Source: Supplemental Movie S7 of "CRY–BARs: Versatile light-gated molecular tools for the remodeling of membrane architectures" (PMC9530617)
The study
The authors fuse the membrane-binding I-BAR domain of the protein MTSS1 to the plant blue-light photoreceptor Cry2 and the red fluorescent protein mCherry, and test what these fusions do under blue light in HEK293T cells and in cultured neurons.

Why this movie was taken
It is part of the tests in neurons. Dissociated neurons from newborn B6 mice (called cortical in the methods, hippocampal in a figure legend) express Cry2-mCh-IBAR without the membrane-anchored Cry2 partner CIBN-GFP-CAAX. The greyscale signal is taken to be mCherry, showing where the fusion protein is. Live widefield fluorescence, 63x oil objective, one image every 30 s; the printed clock runs from 00:00 to 15:30 min:s. No blue light is given from 0:00 to 5:00; from 5:30 to the end a 50 ms blue pulse (470 nm) is given every 30 s, marked BLUE LIGHT. Two panels show neuronal processes side by side; the caption does not explain how they differ. The scale bar length is not stated for this movie.

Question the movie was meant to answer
Do the distribution of the fusion protein and the shape of the neuronal processes change under blue light compared with before it, and if so when and where?

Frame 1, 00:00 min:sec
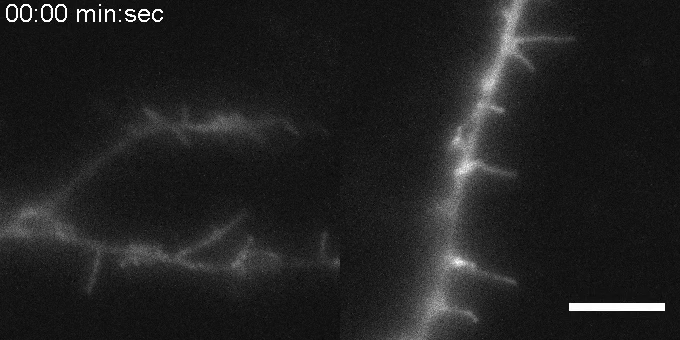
These neurons carry thin, filopodia-like protrusions on their processes, which are probably dendrites. In young neurons, such protrusions are built on actin filaments under a flexible plasma membrane, and some explore for partners and can mature into spines. The MTSS1 I-BAR domain is a curved dimer that binds PI(4,5)P2-rich membrane and favours the inward-facing curve found inside a protrusion; in other work MTSS1 promotes dendritic filopodia (PMC9998662). Here it is fused to Cry2, which self-associates in blue light, within seconds in some variants and more readily when held at a membrane (PMC5482817). With no CIBN at the membrane to recruit it, light should act mainly by clustering the fusion, which could raise its membrane avidity and either bend membrane or simply gather protein into puncta.

In this dark baseline, Cry2-mCh-IBAR already occupies both the shafts and their side protrusions. The thick process carries several protrusions, mostly along one side, and the thinner, dimmer branches of the other panel (called here the thinner neuron, though they might be another part of the same cell) bear them too, so these shapes exist before any stimulation. mCherry is brighter at the bases of some protrusions, which may mean I-BAR enrichment on local membrane, though a thicker volume of cytoplasm would look the same in widefield. Without a membrane or volume marker, membrane-bound and soluble protein cannot be separated.

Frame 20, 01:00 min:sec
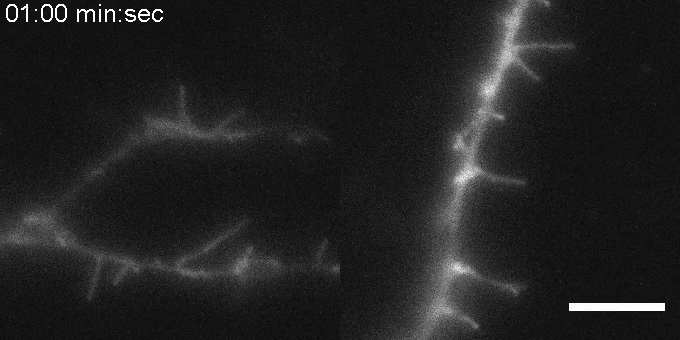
The thinner neuron remodels its protrusions within a minute in the dark, so this turnover is spontaneous and part of the baseline that any light response must exceed. On its upper branch, a barely visible side protrusion lengthens several-fold by 00:30 and then holds, while a short one on the opposite side is lost from view. On the lower branch, a broad mCherry patch gives way to a narrow shaft with a distinct short protrusion. In other neurons, extension at this pace comes from actin polymerising at filopodial tips, and retraction from rearward actin flow outpacing assembly. The patch may have been a small membrane veil collapsing into a filopodium, though protrusions swinging into focus could look similar.

The thick process is steadier: its protrusions keep their places and roughly their lengths, and one tip becomes slightly broader. Its bright bases also persist, which suggests stable local geometry or I-BAR enrichment rather than passing clusters.

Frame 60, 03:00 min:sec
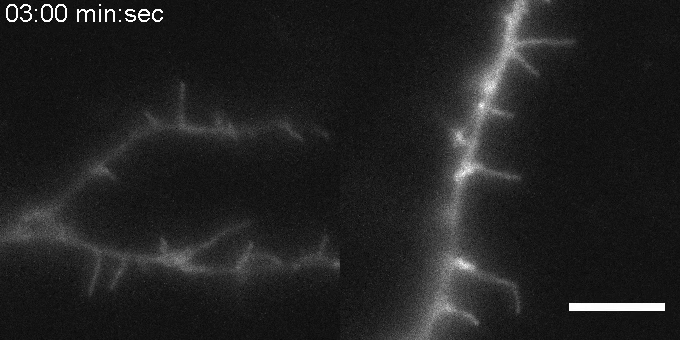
Still in the dark, these neurons keep making protrusions, and the thick process now joins in. Its long lower protrusion, whose tip had broadened by 01:00, sends out a faint new segment by 01:30 that bends sharply from the original axis. The segment is clearer by 02:00 and then holds its length. The broad tip was probably a small actin-rich growth site that restarted assembly in a new direction, perhaps deflected by an obstacle or adhesion. A short protrusion higher on this process also lengthens modestly by 03:00.

In the thinner neuron, a broad mCherry patch forms on the lower branch by 02:30, beside its long oblique protrusion, and a short spike stands there at 03:00. Another spike appears on the upper branch near the branch point. Patch before spike fits small membrane veils giving rise to filopodia, although focus changes remain possible. Growth in bursts and pauses means a single extension after light would not demonstrate a Cry2 effect.

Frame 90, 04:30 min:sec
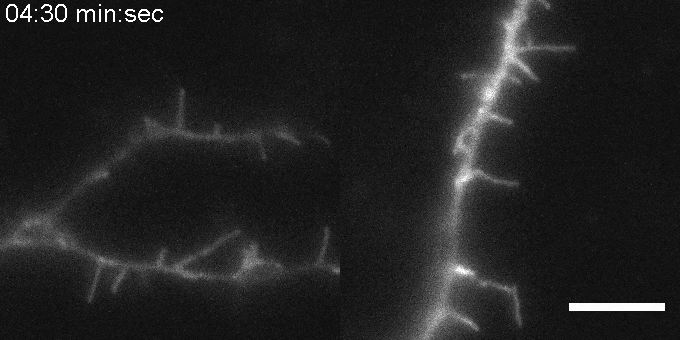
Still in the dark, these neurons add and remove protrusions on both processes, so the thick one is less quiet than it first appeared. On its sparsely decorated side, a faint new protrusion appears at 03:30 and is clear by 04:30. On the other side, a second spur emerges from about 04:00 just below an existing protrusion. A bright mCherry knob puts out a thin oblique spike that is clearest at 03:30 and gone by 04:00. The small dim-centred loop beside this knob was already faintly visible in the first minutes, so it is probably a standing membrane fold, small veil or looped protrusion rather than the folded-back spike. The bent segment lengthens again, consistent with renewed actin assembly at its tip.

On the thinner neuron's lower branch, a spike broadens into a lasting patch while a more distal protrusion extends by 04:00. On the upper branch, one side protrusion is lost and another appears by 04:30. The spike-then-patch order weakens the earlier veil-first reading: the two forms probably interconvert as actin shifts between bundles and branched networks. Focus sharpens through this interval, which may explain some brighter bases and newly visible tips.

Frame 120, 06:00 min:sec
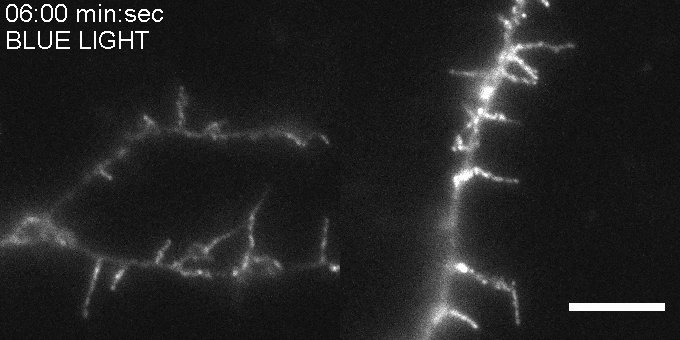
Blue light now drives Cry2-mCh-IBAR into clusters in both neurons, the first change that stands clearly outside the dark baseline. At 05:30 most processes are still about as smooth as in the dark. By 06:00 mCherry is beaded along most protrusions and much of the shafts; its unevenness along the thinner neuron's lower shaft nearly triples in 30 s, while the signal between beads dims. The fusion is therefore probably being drawn from a diffuse pool as photoactivated Cry2 oligomerises, with I-BAR avidity perhaps holding clusters on protrusion membrane. Bleaching alone would not make bright beads, and a focus shift would hardly bead protrusions that were already sharp.

Several protrusions also surge as the pulses begin. The thick process's lowest one is longer by half at 05:30 but back to its old length at 06:00, and the thinner neuron's longest downward one gains over 40% by 06:00. The lower branch's upright spike, begun by 05:00, lengthens strongly, and the spur that emerged in the dark on the thick process grows to meet its neighbour, closing a loop. Growth on this scale is at the top of the dark range, and sharper focus reveals faint tips, so light is only a possible cause.

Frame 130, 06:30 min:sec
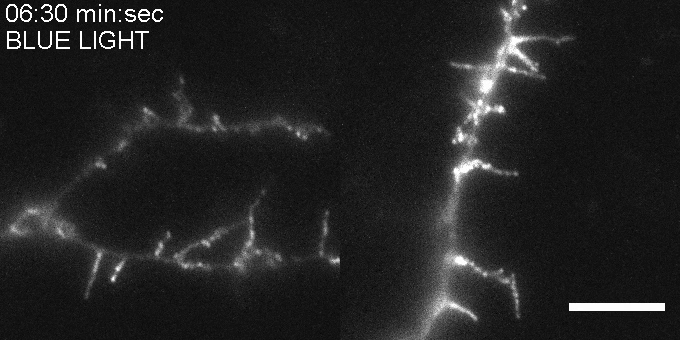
Clusters of Cry2-mCh-IBAR are now consolidating: with the second minute of pulses, some fine beads give way to fewer, brighter ones. This is expected if photoactivated Cry2 oligomers keep capturing fusion protein and merge where membrane confines them. In the thick process's middle protrusion, the faint tip seen at 06:00 disappears and mCherry ends in a bright knob. The actin tip probably retracted, packing clusters together, but protein leaving a thin tip that still exists would look the same without a membrane marker.

On the thinner neuron, the longest downward protrusion also shortens, two small upper-branch spurs compact into beads, and the tall upper spike becomes kinked above a broader base. Spikes came and went in the dark too, so light need not have caused these changes. The loop on the thick process opens, its lower strand now ending freely past the other, so it was probably two touching or overlapping protrusions rather than a fused structure.

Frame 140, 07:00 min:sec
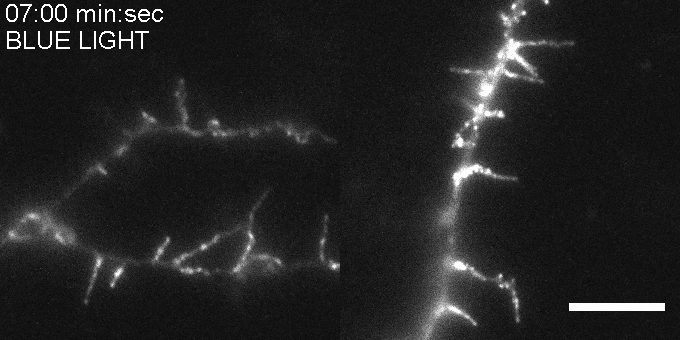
Cry2-mCh-IBAR keeps concentrating in existing protrusions, with no sign yet of a coordinated change in shape. In the thick process's curved protrusion, beads along the inner half brighten and nearly merge, while the outer half stays thinner and smoother. Clusters may grow more where more membrane and fusion protein are available, or actin flow may carry them inward, but single beads cannot be followed well enough at 30 s to decide. Just above it, beads now outline a ring with a dim centre. This fits fusion held along membrane edges, such as a small veil's rim or looping protrusions, though slightly sharper focus may help reveal it.

The thinner neuron's protrusions remain mobile. Its tall upper spike straightens and loses its broad base, so the kink at 06:30 was reversible. The longest downward protrusion keeps the shorter length it had at 06:30, so its retraction has stopped rather than run on into collapse. Clustering thus still permits ordinary protrusion dynamics, probably driven by actin.

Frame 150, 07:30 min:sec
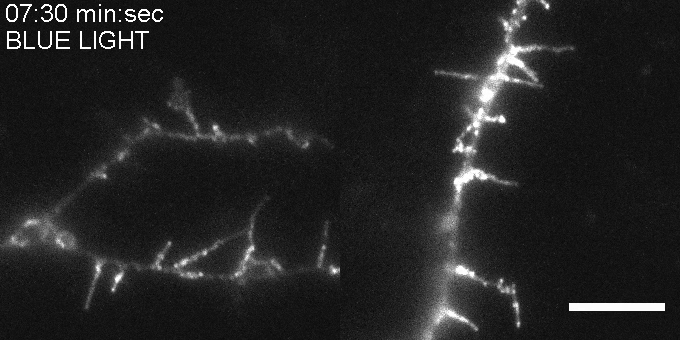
These neurons keep remodelling their protrusions while Cry2-mCh-IBAR stays clustered, so clustering has not locked the underlying actin. In the thick process, the protrusion on the sparsely decorated side lengthens by about a third in 30 s, with faint, fairly smooth mCherry in its new outer part. Actin assembly at the tip probably drives this, with fusion filling in behind, but dark-phase bursts prevent attributing it to light.

The thinner neuron's tall upper spike shifts its foot along the branch, by about a quarter of the spike's length, while its end stays in place; the spike therefore leans, on a narrow stalk. In other cells filopodial bases can slide sideways, and the foot here may be doing so. Its end spreads into a broad, dim patch that resembles a small veil, perhaps formed as bundled actin gives way to a branched network; a tip curling or lifting out of focus could look similar.

Clusters mostly persist: the thick process's curved protrusion remains brightest in its inner half, and its beaded ring survives. The middle protrusion's end knob stays bright, consistent with fusion held there while it exchanges elsewhere.

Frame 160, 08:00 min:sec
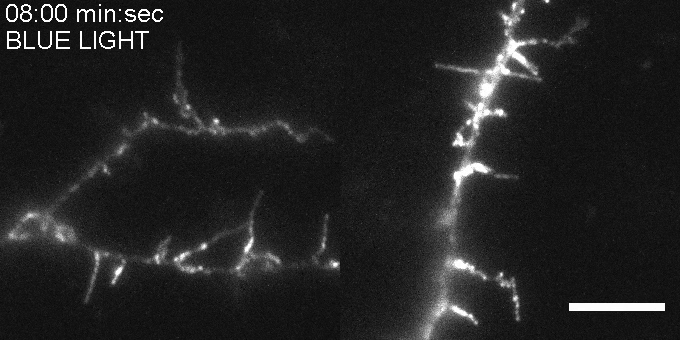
These neurons again reshape protrusion tips while Cry2-mCh-IBAR clusters nearer the shaft hold or strengthen. On the thick process, the uppermost long protrusion, thin and straight at 07:30, bends near its end and spreads into a dim, forked tip. Actin at the tip probably switched from a tight bundle to a branched network, making a small veil or two short filopodia. Its faintness suggests that new membrane forms without first gathering much clustered fusion. The protrusion on the opposite side, which had just grown, now pauses.

The thinner neuron's upper spike does the reverse: its broad patch gives way to a tall, narrow spike, so that the whole structure is now about twice as long as at 07:00, with beads around a small loop in its lower half. Its foot shifts a little farther along the branch. Veil actin was probably rebundled and extended, although an out-of-focus tip swinging back could contribute.

In the curved protrusion, mCherry in the inner segment brightens to the limit of the display, so merged and merely crowded beads cannot be told apart there, and a dim gap now separates it from the faint outer part. Fusion is probably still being captured from neighbouring membrane or carried inward.

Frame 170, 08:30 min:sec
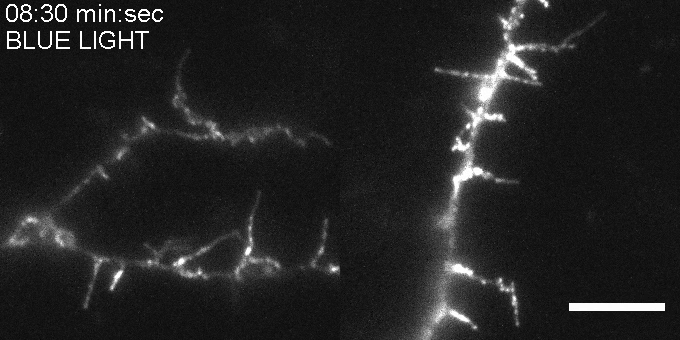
These neurons keep converting protrusion tips between forms, now toward a bundle on the thick process. There, the dim forked tip of the uppermost protrusion resolves into one longer, thin oblique spike with a short spur left at its base. Actin was probably rebundled and extended from one side of a small veil, though two filopodia with only one growing would look similar. The new spike carries faint mCherry, again suggesting that extension does not need a bright cluster first.

The thinner neuron shows the reverse on its lower branch: a short spike spreads into a dim, splayed patch with fine projections. Its tall upper spike bends, and its foot moves on along the branch until it reaches the next spur; since 07:00 it has travelled roughly half the spike's original height. The foot probably slides or unzips along the shaft, so a protrusion's attachment is movable even with clusters around it.

In the curved protrusion, the outer edge of the bright inner segment resolves into separate beads, and the short middle protrusion fills in between its beads. Fusion is thus still being redistributed locally, without a coordinated shape response.

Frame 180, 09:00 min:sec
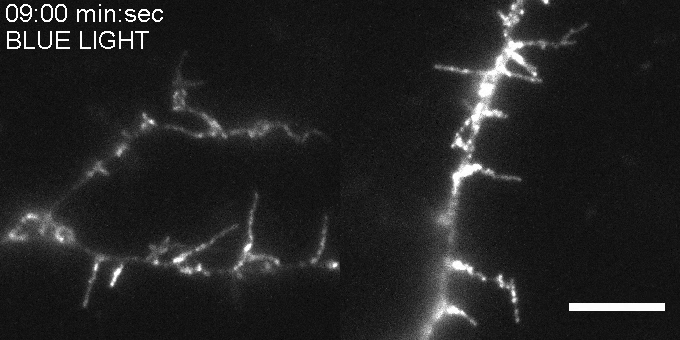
These neurons now show growth and retraction side by side while Cry2-mCh-IBAR stays clustered. On the thick process, the oblique spike that had just extended from the uppermost protrusion loses nearly half its length, so that growth was a brief burst; actin at its tip probably stalled and rearward flow took over. On the thinner neuron, the tall upper spike dims and gains a faint side branch above a beaded loop, probably a new filopodium or the edge of a small veil, although partial defocus could contribute. The loop sits at the elbow where the spike meets an oblique stalk, and the stalk's foot now rests at the neighbouring spur. On its lower branch, the splayed patch persists, with mCherry now more punctate within it.

In the curved protrusion, the outer beads keep much the same spacing, and the inner segment is too bright to resolve. Just above, a beaded strand now more completely outlines the dim-centred ring, consistent with fusion held along membrane edges. Light still changes where the fusion sits more clearly than it changes shape.

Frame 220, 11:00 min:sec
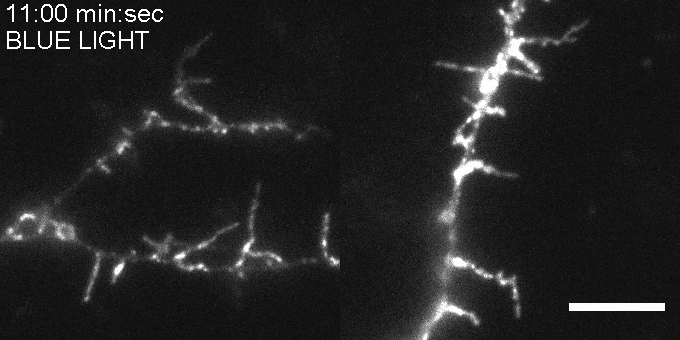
These neurons now remodel their protrusions less. Over these two minutes, the share of protrusion outline that appears or vanishes per 30 s is roughly half its dark level or lower in both, even allowing for brighter protrusions being easier to trace. Clustered I-BAR may stiffen the membrane or occupy PI(4,5)P2 that actin regulators need, but repeated blue light, or a decline that would have come anyway, could also calm them.

Change continues locally. In the thinner neuron, the upper spike bends and extends obliquely by 10:00, then loses some of its faint outer length by 10:30. Its side branch persists, so it was probably a filopodium. Its foot stays put beside the neighbouring spur, while the loop at its elbow narrows by 11:00, perhaps as the loop's two edges draw together. The lower branch's splayed patch ends as several distinct short projections, consistent with veil actin regrouping into bundles.

In the thick process, a faint spur beside the beaded ring becomes clear by 10:00 and persists. The ring and the curved protrusion's bright inner segment also last. Sustained clustering still brings no coordinated elongation or collapse.

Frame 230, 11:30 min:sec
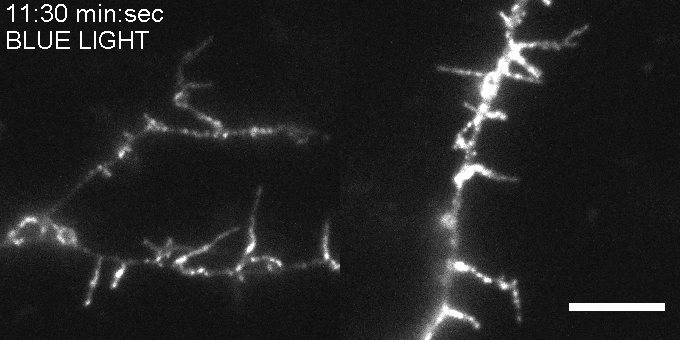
These neurons change little over this half minute, so clustered Cry2-mCh-IBAR is now holding a fairly stable pattern on protrusions that are mostly neither growing nor retracting. On the thick process, the beaded ring, the spur beside it and the paired converging protrusions all persist. The curved protrusion keeps its bright inner segment, too bright to resolve into beads, tapering into a dim outer part of unchanged length. With no new fusion visibly reaching the tip, capture near the base probably still balances any spread outward.

The thinner neuron remains a little more mobile. The stalk of its upper spike straightens and thins, and its side branch curves, consistent with slack membrane drawing tight around an actin bundle. On the lower branch, the compact bright bead beside the longest downward protrusion becomes a slimmer, slightly longer spike. This may be modest actin-driven extension spreading clustered fusion along it, and is well within the dark-phase range.

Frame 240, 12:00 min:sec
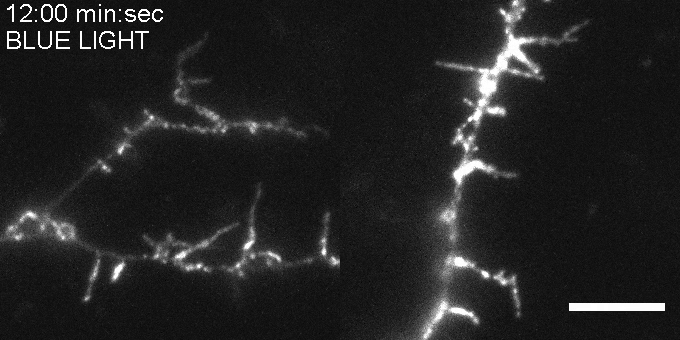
These neurons mostly hold their protrusion shapes while Cry2-mCh-IBAR is rearranged within them, so the pattern is stable overall but its clusters are not fixed. In the thick process, the short protrusion's link to the shaft dims, leaving a narrow gap, while its outer part stays bright. Fusion there is probably being drawn into neighbouring clusters. In the shaft swelling just above, the small dim centre seen over the previous minute partly fills, though most of this swelling is too bright to show how fusion is arranged. The beaded ring loses brightness along its outer edge and its lower beads regroup nearer the shaft, so the supporting membrane, perhaps a small veil or loop, is probably still being remodelled.

On the thinner neuron's lower branch, the slim spike seen at 11:30 shortens back to a compact bright bead, so that extension was brief. The curved protrusion keeps its bright inner segment and nearly the same length: denser clustering near its base still produces no outgrowth.

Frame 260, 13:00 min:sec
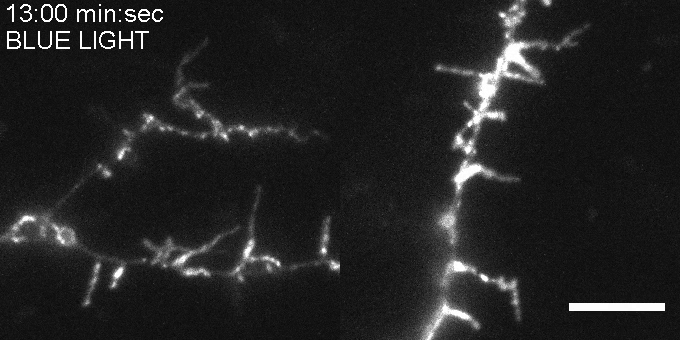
These neurons keep nearly all their protrusions at the same length over this minute, while Cry2-mCh-IBAR goes on regrouping within them. In the thick process's beaded ring, scattered mCherry on the outer edge gathers into one brighter cluster by 12:30 and holds, and the small beads at its shaft-side foot compact by 13:00. The ring's dim centre stays open, so its strands persist and the dimming at 12:00 was probably fusion shifting along them, not loss of the structure. Oligomers merging on confined membrane would do this.

The short protrusion above partly refills its link to the shaft by 13:00, reversing the depletion at 12:00, so fusion still exchanges between shaft and protrusion. The shaft swelling keeps a small dark centre enclosed by mCherry, perhaps a loop or membrane fold.

The thinner neuron's spikes and side branch also persist, and turnover in both neurons stays well below its dark level. More than seven minutes of pulses have therefore produced lasting clustering and quieter protrusions, with no coordinated elongation or collapse.

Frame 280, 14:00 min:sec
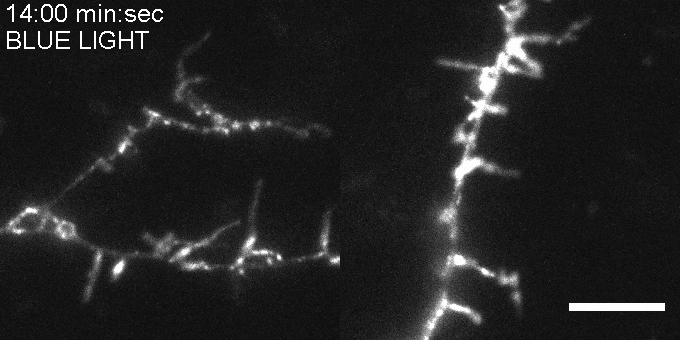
These neurons hold their long protrusions and make only small local changes, while the focal plane moves toward the shafts: outer protrusions look up to a quarter broader than at 13:00 as shafts stay crisp. In the thick process's beaded ring, the beads at its shaft-side foot are no longer distinct by 13:30, and by 14:00 the clusters look softer around a smaller dark centre. The loop or small veil beneath may be tightening, but lifting out of focus would also blur its beads and shrink its gap.

In the thinner neuron, the upper spike's stalk keeps its foot and angle. By 14:00 a short beaded strand runs alongside it, perhaps a small fold or new filopodium. This nearer part stays sharp, so the strand is probably real. On the lower branch, the slim spike, which had reappeared at 13:00, retracts into a compact bead again, repeating its earlier brief cycle. The splayed patch looks less finely divided, but softer focus prevents reading this as a return to a veil, or reading dimmer tips as protein loss.

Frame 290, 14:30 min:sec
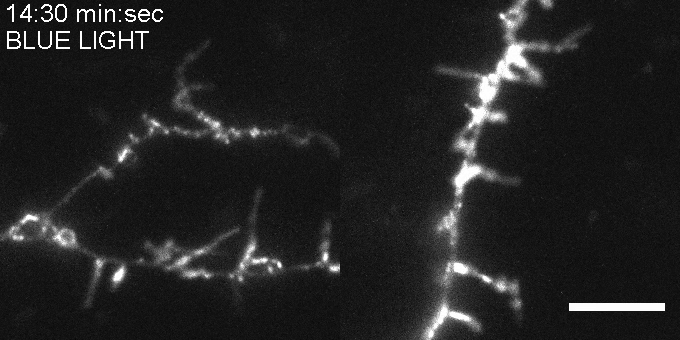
These neurons again keep the lengths of their protrusions while the focal plane drifts farther toward the shafts, so dimmer, smoother outer parts cannot be read as loss of Cry2-mCh-IBAR. In the thick process's paired converging protrusions, both outer parts blur together. The short protrusion below again loses signal in its narrow link to the shaft, as at 12:00, and this lies close to the sharp shaft, so fusion is probably still exchanged there reversibly. The beaded ring's upper strand fades away from the shaft while a small dark centre remains. Fusion may be moving off that edge, but the ring blurs as a whole and defocus explains it equally well.

In the thinner neuron, the upper spike's paired basal strands resolve into one stalk, probably as they draw together. The upper branch's faint outer end curves and reaches slightly farther, perhaps by extending or coming into view. Nine minutes of pulses have left clusters lasting and protrusions quieter than in the dark, but still bring no coordinated elongation or collapse.

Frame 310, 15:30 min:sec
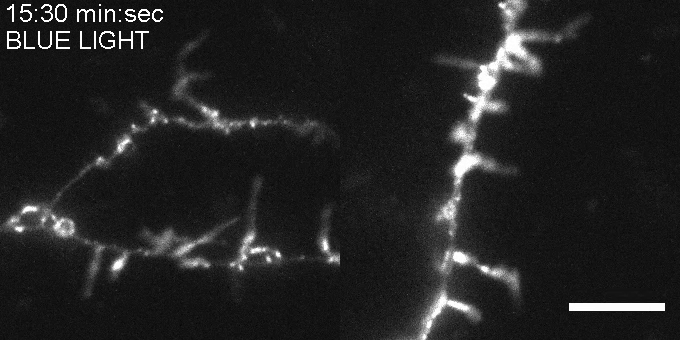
These neurons end with Cry2-mCh-IBAR still clustered and their protrusions quiet. The focal plane now lies on the shafts, where beads are crisp, while most protrusions are blurred. The thick process's beaded ring becomes one soft, rounded mound: its dark centre is lost by 15:00. The loop may have closed, but it has blurred together with the neighbouring protrusions, so it has probably just left focus. The spur beside it stays sharp only because it lies nearer the focal plane. Dimmer outer parts of the converging and short protrusions have the same explanation. In the thinner neuron, the upper branch's faint outer end broadens into a patch, perhaps a veil or defocus, while its long spikes persist.

After ten minutes of pulses, the clear response is rapid, lasting clustering within existing structures. Protrusions neither elongate nor collapse together, but they come and go less than in the dark, perhaps because clustered I-BAR holds their membrane. Without an unlit neuron or a Cry2-only control here, light, time and I-BAR's own contribution cannot be separated.

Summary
These neurons carry filopodia-like protrusions, probably actin-driven, and Cry2-mCh-IBAR occupies both shafts and protrusions. In the dark (00:00–05:00) the fusion is mostly smooth, and protrusions already extend, bend, vanish and switch between spikes and broad, veil-like patches. At 05:30, as pulses begin, mCherry is still nearly as smooth as before, though several protrusions are longer, some only briefly. By 06:00 mCherry is beaded in both neurons while the smooth signal between beads dims, as expected if photoactivated Cry2 oligomerises and draws fusion from a diffuse pool. Until about 09:00 protrusions stay mobile: the uppermost one forks at 08:00, extends by 08:30 and loses nearly half its new spike by 09:00, and the thinner neuron's upper spike doubles in length by 08:00 while its foot moves along the branch to a neighbouring spur. From about 09:00 turnover falls to roughly half its dark level or lower and stays low. From 13:30 the focal plane moves to the shafts, so late blurring of protrusions, including the beaded ring, is not evidence of protein loss or closure. The two panels shake together, so they are probably crops of one recording and may not be separate cells.

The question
Largely answered for distribution: smooth up to 05:30, beaded along protrusions and shafts of both neurons by 06:00, and still clustered at 15:30. Beading within one or two pulses, after a dark period without it, links it closely to light. For shape, no coordinated elongation or collapse follows, unlike the filopodial retraction that the companion HEK293T movies are captioned as showing. Protrusion turnover does decline, in both panels and after allowing for brightness. In the companion neuron movie with CIBN, the same measure stays near its dark level under light, so quieting is not a general effect of the pulses. That is a different cell with a membrane partner, however, so cause is not settled. Several protrusions seen at 06:00 but not at 00:00 arose before light. Without a membrane marker, unlit neurons or a Cry2-mCherry control, subtle shape effects and I-BAR's contribution stay unresolved.

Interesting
1. Fusion outlines dark-centred loops in the thinner neuron's swelling where its branches meet. A faint outline exists at 00:00, loops are clear by 09:00, and a compact ring stands out at 15:30, helped by focus moving onto the shaft. Clusters may line internal vacuoles, membrane folds or looped protrusions. The rings are clear, their identity is not; a membrane dye, fluid-phase tracer and confocal stacks would separate these.

2. The curved protrusion is bright in its inner half and dim outside. This gradient exists in the dark and steepens by at least half under light; the inner part exceeds the display range, so its true rise and bead pattern are hidden. Clusters may be trapped by membrane composition or curvature, or carried inward by actin flow. Photobleaching each half, PI(4,5)P2 and actin reporters, and an I-BAR lipid-binding mutant could test it.

3. The uppermost protrusion's new spike at 08:30 carries only faint mCherry, so growth may not need prior clustering. I am moderately sure, because thin tips hold little signal. Faster imaging with membrane and actin markers would test this.

4. Protrusions quiet after about 09:00. Clusters may stiffen membrane or occupy PI(4,5)P2, but light exposure or time could also do it. I am fairly sure of the decline, not the cause; unlit neurons, Cry2-mCherry alone and a dark recovery period would separate these.

